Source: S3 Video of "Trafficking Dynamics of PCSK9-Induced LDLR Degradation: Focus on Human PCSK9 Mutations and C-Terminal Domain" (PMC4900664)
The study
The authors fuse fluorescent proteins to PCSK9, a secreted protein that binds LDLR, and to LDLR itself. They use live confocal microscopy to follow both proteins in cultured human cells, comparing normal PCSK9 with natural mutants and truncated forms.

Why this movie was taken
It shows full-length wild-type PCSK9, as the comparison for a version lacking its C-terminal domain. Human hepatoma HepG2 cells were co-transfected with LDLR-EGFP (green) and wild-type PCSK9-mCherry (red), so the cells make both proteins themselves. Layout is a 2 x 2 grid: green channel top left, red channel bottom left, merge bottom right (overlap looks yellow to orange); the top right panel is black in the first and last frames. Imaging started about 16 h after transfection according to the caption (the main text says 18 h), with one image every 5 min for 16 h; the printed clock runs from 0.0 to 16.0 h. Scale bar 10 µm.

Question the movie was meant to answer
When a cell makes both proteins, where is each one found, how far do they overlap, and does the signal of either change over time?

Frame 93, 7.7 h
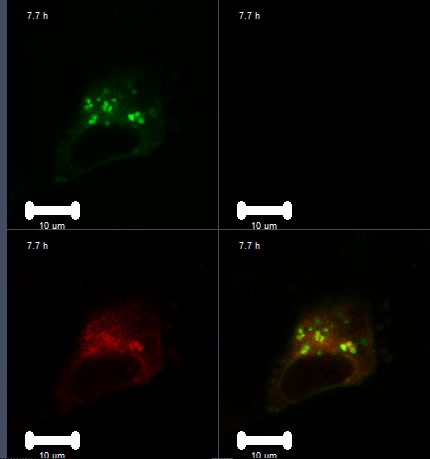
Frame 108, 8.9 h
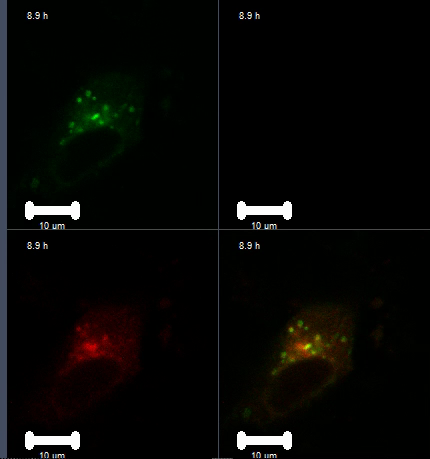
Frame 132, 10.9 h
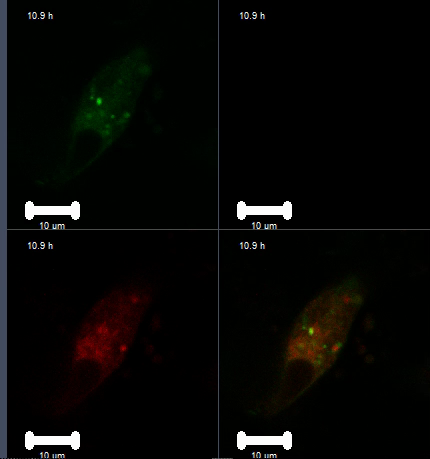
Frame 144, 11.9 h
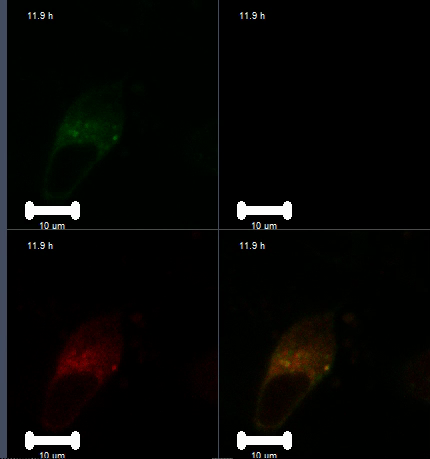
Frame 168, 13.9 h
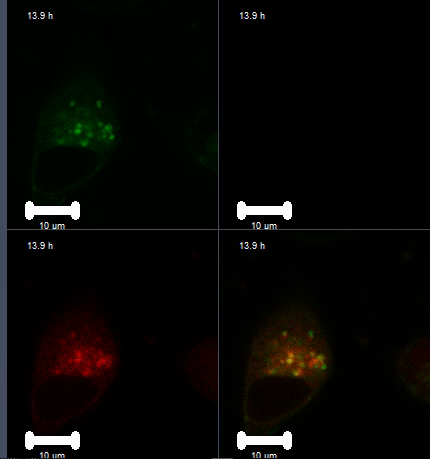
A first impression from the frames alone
LDLR fades from its bodies while PCSK9 stays in them, so their LDLR:PCSK9 ratio falls. Seen: LDLR-dominant bodies at 2-5 h become balanced in many bodies at about 13 h and PCSK9-dominant in many by 16 h. PCSK9 spots remain distinct. Known: PCSK9 directs LDLR to lysosomes, acid dims EGFP more than mCherry, and mCherry resists lysosomal breakdown. Inference: the ratio may record a slow ageing of the whole endolysosomal population towards acidic or degradative contents, rather than only a change in how many bodies are shared. It could equally be degradation or EGFP quenching.

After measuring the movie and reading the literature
Receptor signal fades in vesicles, PCSK9 signal stays
In one liver cell filmed for 16 hours, the green receptor signal in its bright vesicles drops to about a third while the red PCSK9 signal hardly changes; the cause is untested, and single vesicles could not be followed.

Two things could not be tested and come first. No single body could be followed in this movie: the spot pattern loses most of its similarity in 5 min and nearly all in 30 min. And no marker, inhibitor or non-binding PCSK9 was filmed, so the cause is inferred.

PCSK9 is a secreted protein that sends the LDL receptor to be broken down. This movie shows one HepG2 cell making both. The first reader saw receptor-rich green bodies give way to PCSK9-rich red ones and asked whether the organelles were ageing.

The shift is real in this one cell. Between 2-8 h and 14.5-16 h, receptor signal in the bodies falls to 0.35 of its start, while PCSK9 stays at 0.99; bodies with more red than green rise from 27% at 2-5 h to 70% at the end. The surrounding diffuse ratio falls only to 0.80. The body ratio falls in 12 of 12 detector settings, but to 0.23-0.36 when bodies are chosen by green or both colours, and only to 0.57-0.76 when chosen by red. So the change is mainly loss of receptor signal from receptor-bright bodies. It starts after about 8 h and is uneven, with a brief rebound at 13 h.

Whether bodies change content or are replaced stays open: green-only bodies drop from 13 to 3 per frame. Of the reader's mechanisms, acid quenching is the weaker, because EGFP follows the receptor's cytoplasmic tail and so faces cytosol. Ordinary breakdown and falling supply, with a red tag that survives lysosomes, would suffice. Bleaching of old pools is not excluded.

The other movies argue against a specific reading. The exact pattern repeats in 0 of 3 other cells (2 movies). The ratio falls in 2 of 3, mostly because red rises, and one of those, S4, carries a PCSK9 that does not lower the receptor (blot). Four S4 bodies stayed nearly pure red to the end, but all were already low in green when tracking began, and 11 of the 15 longest tracks did not end that way.

The paper prints this cell in Fig 5A and treats high red with low green as the readout of active PCSK9. It does not measure bodies. Earlier work has PCSK9 reaching lysosomes apart from recycling receptor or regardless of direct binding. What is left as new is a per-body time course in one cell.

My verdict: confirmed, modest, one cell, known kind of process. Fast tracking with a lysosome marker, a protease inhibitor and a non-binding PCSK9 would separate breakdown from replacement.

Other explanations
1. Population replacement (about 27%, overlapping with the best guess): green-only bodies disappear (13 to 3 per frame) and PCSK9-containing ones take their place, no body changing content. For: class counts change; bodies cannot be followed beyond 5-15 min; red-selected bodies shift little. Against: even the 10 brightest green bodies per frame drop to 0.27 with red unchanged, though selection cannot settle it.
2. Photobleaching of EGFP or drift (about 10%). For: diffuse ratio falls 20%; slow-turnover bodies bleach most; no bleach control. Against: nuclear-envelope ratio ends where it began (coarse); green holds or rises in the S4 main cell and S2 lower cell at the same interval, laser settings not given.
3. Acid quenching of EGFP, the reader's second option (about 6%). For: EGFP is more acid-sensitive than mCherry (established). Against: EGFP is fused after the LDLR cytoplasmic tail, so it faces cytosol and meets acid only after inward budding and rupture of inner vesicles (inference).
4. Focus or shape change (about 2%): may explain the 10-12 h dip, not falling green with steady red.

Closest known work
Nearest: PMC4900664 (opened, source): same cell; says active PCSK9 gives low LDLR and high PCSK9. Left as new: only the per-body numbers and their timing in one cell.
PMC3886665 (opened in part): in SV-589 fibroblasts added PCSK9 reaches lysosomes as a dissociated ligand while LDLR recycles. Same: PCSK9 in lysosomes without LDLR. Differs: resistant fibroblasts, no co-expression movie.
PMC3624461 (opened in part): PCSK9 follows its endolysosomal route regardless of direct LDLR binding, via APLP2. Same: LDLR-poor, PCSK9-positive endolysosomes are expected. Differs: no long two-colour movie in the passages read.
PMC3931630 (opened in part): mCherry can be freed from a lysosomal fusion and resists acid quenching. Explains the tag asymmetry; different protein.
PMC4408062, PMC11119474, PMC11966430 (not opened; search openings only): related PCSK9 trafficking and LDLR-EGFP reporter work.

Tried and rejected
Following single bodies in the main movie: rejected, spot maps decorrelate within 5-15 min. Hourly red-anchored medians jump between 0.25 and 1.44 and include the red perinuclear patch, probably Golgi; red selection was repeated with fixed numbers and weakens the claim. S1: little signal until 11-13 h. S2 lower cell: ratio 0.97 to 0.93, with 35-54% of bodies saturated after 6 h. S4 main cell is 31-45% saturated at 6-15 h, its correlation falls late (0.59 to 0.24), opposite to the main movie, and its ratio was 2.2 at 1-2 h. The S4 track region was chosen by eye; 11 of the 15 longest tracks did not end as bright red-only bodies, and several kept or lost both colours. A first S4/S2 script returned nothing, rerun on every third frame.

